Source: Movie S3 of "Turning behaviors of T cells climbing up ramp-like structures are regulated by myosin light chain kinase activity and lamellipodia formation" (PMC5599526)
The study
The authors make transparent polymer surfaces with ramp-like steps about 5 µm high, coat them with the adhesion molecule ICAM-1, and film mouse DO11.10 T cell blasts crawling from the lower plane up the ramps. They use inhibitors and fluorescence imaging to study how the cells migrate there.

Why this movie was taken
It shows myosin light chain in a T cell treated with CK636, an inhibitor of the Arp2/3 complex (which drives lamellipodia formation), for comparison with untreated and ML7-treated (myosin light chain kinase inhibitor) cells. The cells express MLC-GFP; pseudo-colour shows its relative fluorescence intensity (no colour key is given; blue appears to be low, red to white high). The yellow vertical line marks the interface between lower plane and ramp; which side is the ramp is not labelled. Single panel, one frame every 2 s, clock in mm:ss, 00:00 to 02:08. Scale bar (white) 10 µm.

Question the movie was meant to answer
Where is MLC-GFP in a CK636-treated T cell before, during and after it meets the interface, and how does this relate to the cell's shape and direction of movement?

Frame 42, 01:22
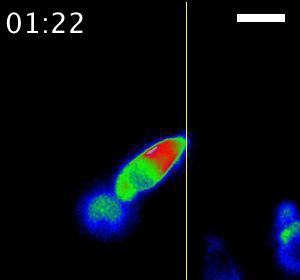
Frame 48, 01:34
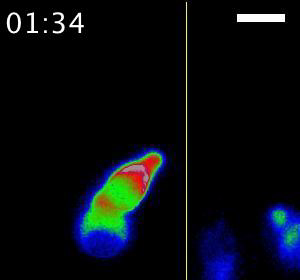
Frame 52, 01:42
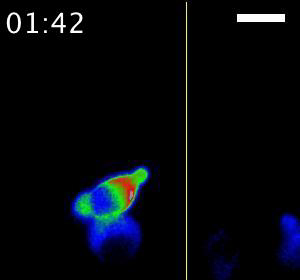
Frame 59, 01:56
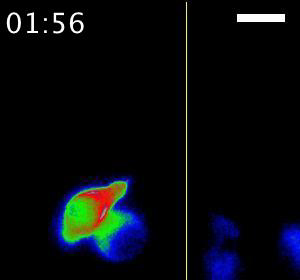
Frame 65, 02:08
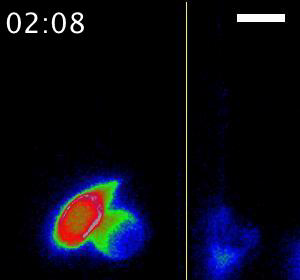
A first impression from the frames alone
The two cells pivot around each other as a doublet, with the neighbour's MLC-rich pole kept toward the T cell. Seen: after the outlines merge (about 01:24-01:26), the line from the T cell's centre to the neighbour's low-MLC zone swings steadily by roughly 90 degrees between 01:34 and 02:08. The neighbour goes from lying ahead of the T cell to lying beside it. By eye, the centre spacing is about 12 µm at both ends and shorter midway. The neighbour's MLC-rich side turns too, from facing along the interface to facing sideways, and stays toward the T cell. Inference: simple drift apart would break the link, and a passing overlap would not turn the neighbour's pole. The cells may be attached, with the neighbour dragged or rolled about a shared contact. The notes treated the neighbour's motion as small drifts. LFA-1/ICAM-1 binding between T cell blasts is established and could supply the grip. Independent crawling past each other remains possible.

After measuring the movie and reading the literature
Passing T cell shoves and turns its neighbour
In one filmed encounter, a crawling T cell runs into a round neighbour and keeps going straight while the neighbour shifts about 4 µm off its track and the neighbour's dim, probably nuclear, side swings round by about 65 degrees, so that its bright side comes to face the passing cell.

This is one encounter, under CK636, with no adhesion-blocking, 3D or surface-marker data, so attachment and whole-cell rolling remain untested.

After crossing the interface, the crawling T cell touches a round, dimmer neighbour at about 01:22-01:26. The first reader saw the two pivot as a doublet with the neighbour's MLC-rich side kept toward the T cell. The angles are real; mutual orbiting is not.

I fitted the neighbour's edge with a circle and tracked the T-cell centroid, contact patch and the neighbour's dark zone. The T cell's bearing from the neighbour swings from 50 to 153 degrees between 01:26 and 02:08. Yet the T cell's path is straight to within 0.26 µm. It advances 15.1 µm while the neighbour shifts 4.4 µm, nearly all sideways. Holding the neighbour fixed gives the same swing (to 160 degrees); holding the T cell fixed gives little (to 69). So the T cell crawls past as the neighbour is displaced. Spacing shrinks from 13 to 8 µm and does not recover.

The neighbour's pole is more interesting. It is visible, though blurred, before contact, and does not point at the T cell. During 01:26-01:38 the contact slides over the neighbour by 43 degrees while the pole turns 15. From then on the pole stays within about 10 degrees of the contact as both turn some 50 degrees further. Glare cannot explain most of this: a frozen neighbour overlaid with each frame's T cell reads 77-91 degrees, not 146, leaving at most about 14 degrees of bias.

The best reading is a collision with mechanical or adhesive coupling. The dim zone is probably the nucleus (inference), so a nucleus pushed away from a moving contact would look the same in one plane as a rolling cell. Active polarisation is less likely because the pole came first.

Against a firm grip: the early slip, and no slowing for about 25 s; later slowing from 30 to 8 µm/min fits a tether but does not prove one. Against causation: the fitted neighbour centre moved 1.7 µm up to first touch, though only 0.4 µm sideways, and changes in pole and bearing correlate only 0.63.

No other MLC movie shows a touching pair (0 of 3); the DIC movie's contact is cut off.

The paper does not discuss it; Fig 5C ends at first touch. T-T clustering by LFA-1/ICAM-1 is known, as are walk-past, sticking and rotating pairs in other cells. Two T-T synapse papers could not be opened. What is left is one measured example.

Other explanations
1. Internal re-arrangement: a stiff, dim nucleus is pushed away from wherever the contact lies, with no rotation of the neighbour's surface (one form of the coupling above). For: the dark zone is the likely nucleus (inference), the bright zone funnels to the contact, and the pole follows the contact patch. Against: nothing decisive; no surface landmark. About 35-40%.
2. Active synapse-like polarisation toward the partner. For: the pole ends on the contact. Against: a pole was already visible by about 01:08, before contact, pointing elsewhere, though blurred. About 10%.
3. Independent crawling past, neighbour moving by itself. For: the bearing swing needs only the T cell's motion; the fitted neighbour centre moved 1.7 µm before or at first touch. Against: sideways motion is 0.4 µm before contact and about 5 µm in the next 24 s, and the pole turn starts only then. About 15%.
4. Bleed-through or focus artefact. Against: halo and composite controls. For: composite bias of up to 14 degrees; the neighbour is blurred before frame 31 and sharp only by frame 44. Under 5% for the whole post-contact turn.
5. T cell lying partly above the neighbour, contact only in projection. Not excluded without z.

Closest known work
Nearest opened: PMC5161303: two-cell collisions reverse, stick, walk past or chain, with rotating pairs in the model. Same: walk-past/stick class. Differs: a model of confined cells with contact inhibition; no neighbour pole measured in the passages read.
PMC6143661 (opened): activated T cells form LFA-1/ICAM-1-dependent homotypic clusters; makes a grip plausible; no pairwise pivot in the passages read. It cites Sabatos 2008 and Gerard 2013 on T-T synapses; I tried PMC4466225 and PMC3962671, neither available, so these are unchecked.
PMC11391060 (opened): clustering of activated CD8 T cells needs CD11a/LFA-1 and F-actin; clusters, not a passing pair.
PMC4931467 (abstract only): migrating cells deform obstacle droplets.
Left as new: one measured case of a T cell passing another while the neighbour is displaced and its MLC/nucleus axis follows the contact. None found in ten searches of an open subset.

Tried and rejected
Mutual orbiting as the cause of the bearing swing: rejected by the straight T-cell path and the frozen-neighbour calculation. Glare: rejected as the main cause by halo profile and composite control, with up to 14 degrees of bias left. Watershed outline of the T cell failed in frames 44-53, so T-cell values come from the later mask; the far-pixel gradient of a check shares that weakness before frame 54. The pole-bearing correlation of 0.99 is not used as proof: two smooth monotonic tracks correlate anyway; smoothed changes give 0.63 (bearing) and 0.60 (contact), one pair. Shared flicker test uninformative (0.10; crude statistic). Neighbour radius jump at frames 43-44 put down to focus, not swelling. Circle fits at frames 29-30 are poor and not used.

